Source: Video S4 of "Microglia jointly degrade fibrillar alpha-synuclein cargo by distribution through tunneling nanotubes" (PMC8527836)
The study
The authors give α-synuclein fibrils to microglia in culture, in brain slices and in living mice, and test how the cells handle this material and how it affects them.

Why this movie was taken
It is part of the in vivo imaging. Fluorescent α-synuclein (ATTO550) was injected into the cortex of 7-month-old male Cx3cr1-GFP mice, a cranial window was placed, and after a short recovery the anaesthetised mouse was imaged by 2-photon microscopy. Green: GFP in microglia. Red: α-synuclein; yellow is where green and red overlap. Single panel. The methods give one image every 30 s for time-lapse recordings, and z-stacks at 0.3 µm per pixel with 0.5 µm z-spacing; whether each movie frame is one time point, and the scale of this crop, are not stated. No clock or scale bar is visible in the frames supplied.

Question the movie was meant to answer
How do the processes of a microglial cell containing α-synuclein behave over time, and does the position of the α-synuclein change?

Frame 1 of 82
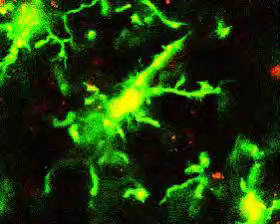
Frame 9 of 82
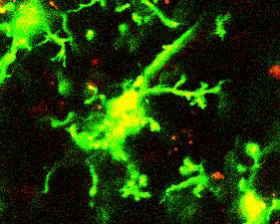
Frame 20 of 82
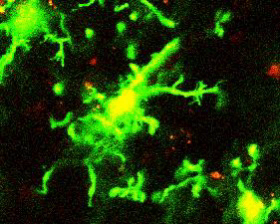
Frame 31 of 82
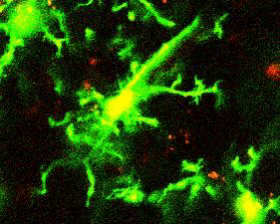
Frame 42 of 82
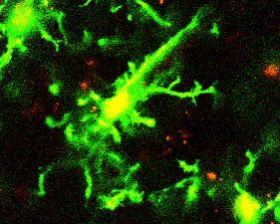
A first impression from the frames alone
Seesaw between the two poles: the sheet surges as the thick process collapses, and the process regrows as the sheet empties. Seen: the sheet thickens and spreads from about frame 7 to 9 while the thick process is still long. The process then shortens between about frames 9 and 12. It stays short while the sheet is full and lengthens again from about frame 19 to 31 as the sheet thins to strands. The notes describe both events but do not treat them as coupled. Inference: the two poles may share a limited pool of cytoplasm, membrane, actin or cortical tension, so that one side grows at the expense of the other, as in competing fronts of other motile cells. A contraction that squeezes cytoplasm and cargo across the soma would also give this order. It is a single cycle, so coincidence or a small tilt of the focal plane remains possible.

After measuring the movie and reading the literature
One microglial arm shrinks as opposite sheet fills
In one immune cell in a living mouse brain, a sheet on one side of the cell body filled while the base of a thick arm on the other side narrowed, the arm's tip then pulled back and later regrew as the sheet emptied, but this was seen once and its cause was not tested.

What is untested comes first. Conservation of volume, contraction and repetition in further cells cannot be examined here: the movie is one clipped plane of one cell, with no cytoskeletal marker and no fibril-free control.

What is seen is one event in one cell. A thick process and a veil-like sheet lie on opposite sides of the soma. The sheet's red signal climbs from about 158 to 279 between frames 6 and 11 and is back at 148 by frame 31. The process tip withdraws 19 px (about 6.5 um) over frames 9-11, stays short to frame 17, then regrows past its earlier length. Deposits keep their brightness and the cell's right-hand process keeps its position, so whole-field focus or drift is not the cause. The first reader's description is correct.

A feature not on the reader's list is that the process base narrows from about 20 to 14 px from frame 7, together with the start of the filling and three to four frames before the tip moves. It holds at four thresholds and is the only narrowing of that depth in 82 frames. Granular material spreads from the soma into the sheet meanwhile. One contraction near the base would fit; that is inference.

Much speaks against going further. Before the surge, tip and sheet grow together (r = +0.74), and after frame 28 they are again weakly positive. Surrogate series match the best lagged correlation in 5.7% of draws. Three other structures reach -0.6 to -0.7 with the sheet. A smaller sheet rise at frames 41-45 has no tip drop. The sheet gains 113 units of red while the process loses 20, and the whole cell brightens by 24% in red and 10% in green, so the soma, which is clipped, or other planes must supply the rest. The neck's centre shifts about 2 px, so a local roll remains possible.

In Video S3 a lamella grows as the opposite process fades (r = -0.97, frames 2-25), but other arms fade too, nothing regrows, and both later decline together. The full cycle therefore repeats in 0 of 1 testable movie, and that cell seems to lie in the same field.

The authors show this event in Fig S7F as cargo returning to the soma, without mentioning the process, and stop before regrowth. Opposite-pole coupling is established in migrating cells (PMC13279283). What is left as new is one compatible event in a microglial cell in vivo. Unclipped 3D stacks, faster sampling and fibril-free cells would decide it.

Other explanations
1. Two independent events coinciding once. For: tip and sheet correlate positively outside the surge, surrogates 5.7%, 1 of 2 sheet rises lacks a tip drop, and two lower-left arms and one top fragment also reach r -0.60 to -0.70 with the sheet. Against: close order, and the unique neck narrowing at the same frames. About 40%.

2. Local roll or depth movement of the cell. For: in-plane total rises 10-24%; a lower fragment brightens with the sheet (106 to 173); the neck centre shifts about 2 px; one plane only. Against: the right-hand process stays within 0.4 px, the mid and distal process hold their lateral position to about 1 px, and the tip edge retreats over f10-12 without a blurred remainder, although the tip did dim at f10 before it went. About 20%. Whole-field defocus or drift: under 5%.

3. Strict sharing of a conserved pool. For: the sign of the change. Against: about one fifth of the red budget is met and the total rises. About 5%; the clipped soma prevents exclusion.

4. The red shows cargo, as the authors read it. Red at fixed green in the sheet is 38.7, 43.4 and 39.7 before, at and after the peak, so most red follows green and bleed-through or thickness may explain much of it. Compatible with 1, 2 or the coupling; it limits what red proves.

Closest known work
Nearest opened: PMC13279283 (passages). Local Rac protrusion activates Rho at the opposite side through membrane tension, and Rho contraction favours Rac distally. Same front-rear logic, shown causally in migrating cells in culture (n = 29-43 cells in the passages read). Left as new: only that one microglial cell in vivo shows one event compatible with it.

PMC8527836 (source, opened): same cell and event; reports cargo return, not the process-sheet relation.

PMC6391022 (opened, passages): germ-cell blebs grow by cytoplasm redistribution at constant volume with body contraction; there the budget closes, here it does not.

PMC7265309 (opened, passages): microtubule loss triggers actomyosin retraction of competing protrusions in dendritic cells; a branched immune cell, but migrating.

PMC9674339 (opened, passages): zebrafish microglia, one phagocytic branch at a time, thick branches retract at 3.6 um/min; no opposite-pole coupling in the passages read.

PMC12993954 (opened, passages): Arp2/3 in microglial motility; opposite poles not paired in the passages read.

PMC6513965 (opened, search words gave no match; abstract seen): microglial motility under isoflurane.

PMC4900667 (not opened, abstract only): membrane tension inhibits actin assembly at long range in neutrophils.

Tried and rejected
Standing seesaw: rejected; positive correlation before and after the surge, and 1 of 2 sheet rises has no tip drop.

Process content simply transferred to the sheet: meets about one fifth of the red gain.

Neck narrowing as a threshold effect: rejected at four thresholds.

Neck before sheet: withdrawn as an ordering claim; the 1-frame difference is within sampling.

Whole-field defocus, drift, repeated frames: rejected.

Deposit dip at f13 in the first tracking: not seen again with fixed registered windows.

Anticorrelation as proof: not specific, since three other structures reach r -0.60 to -0.70.

Tip values after about f48 are limited by the end of the sampled line and by threshold breaks, so they were not used.

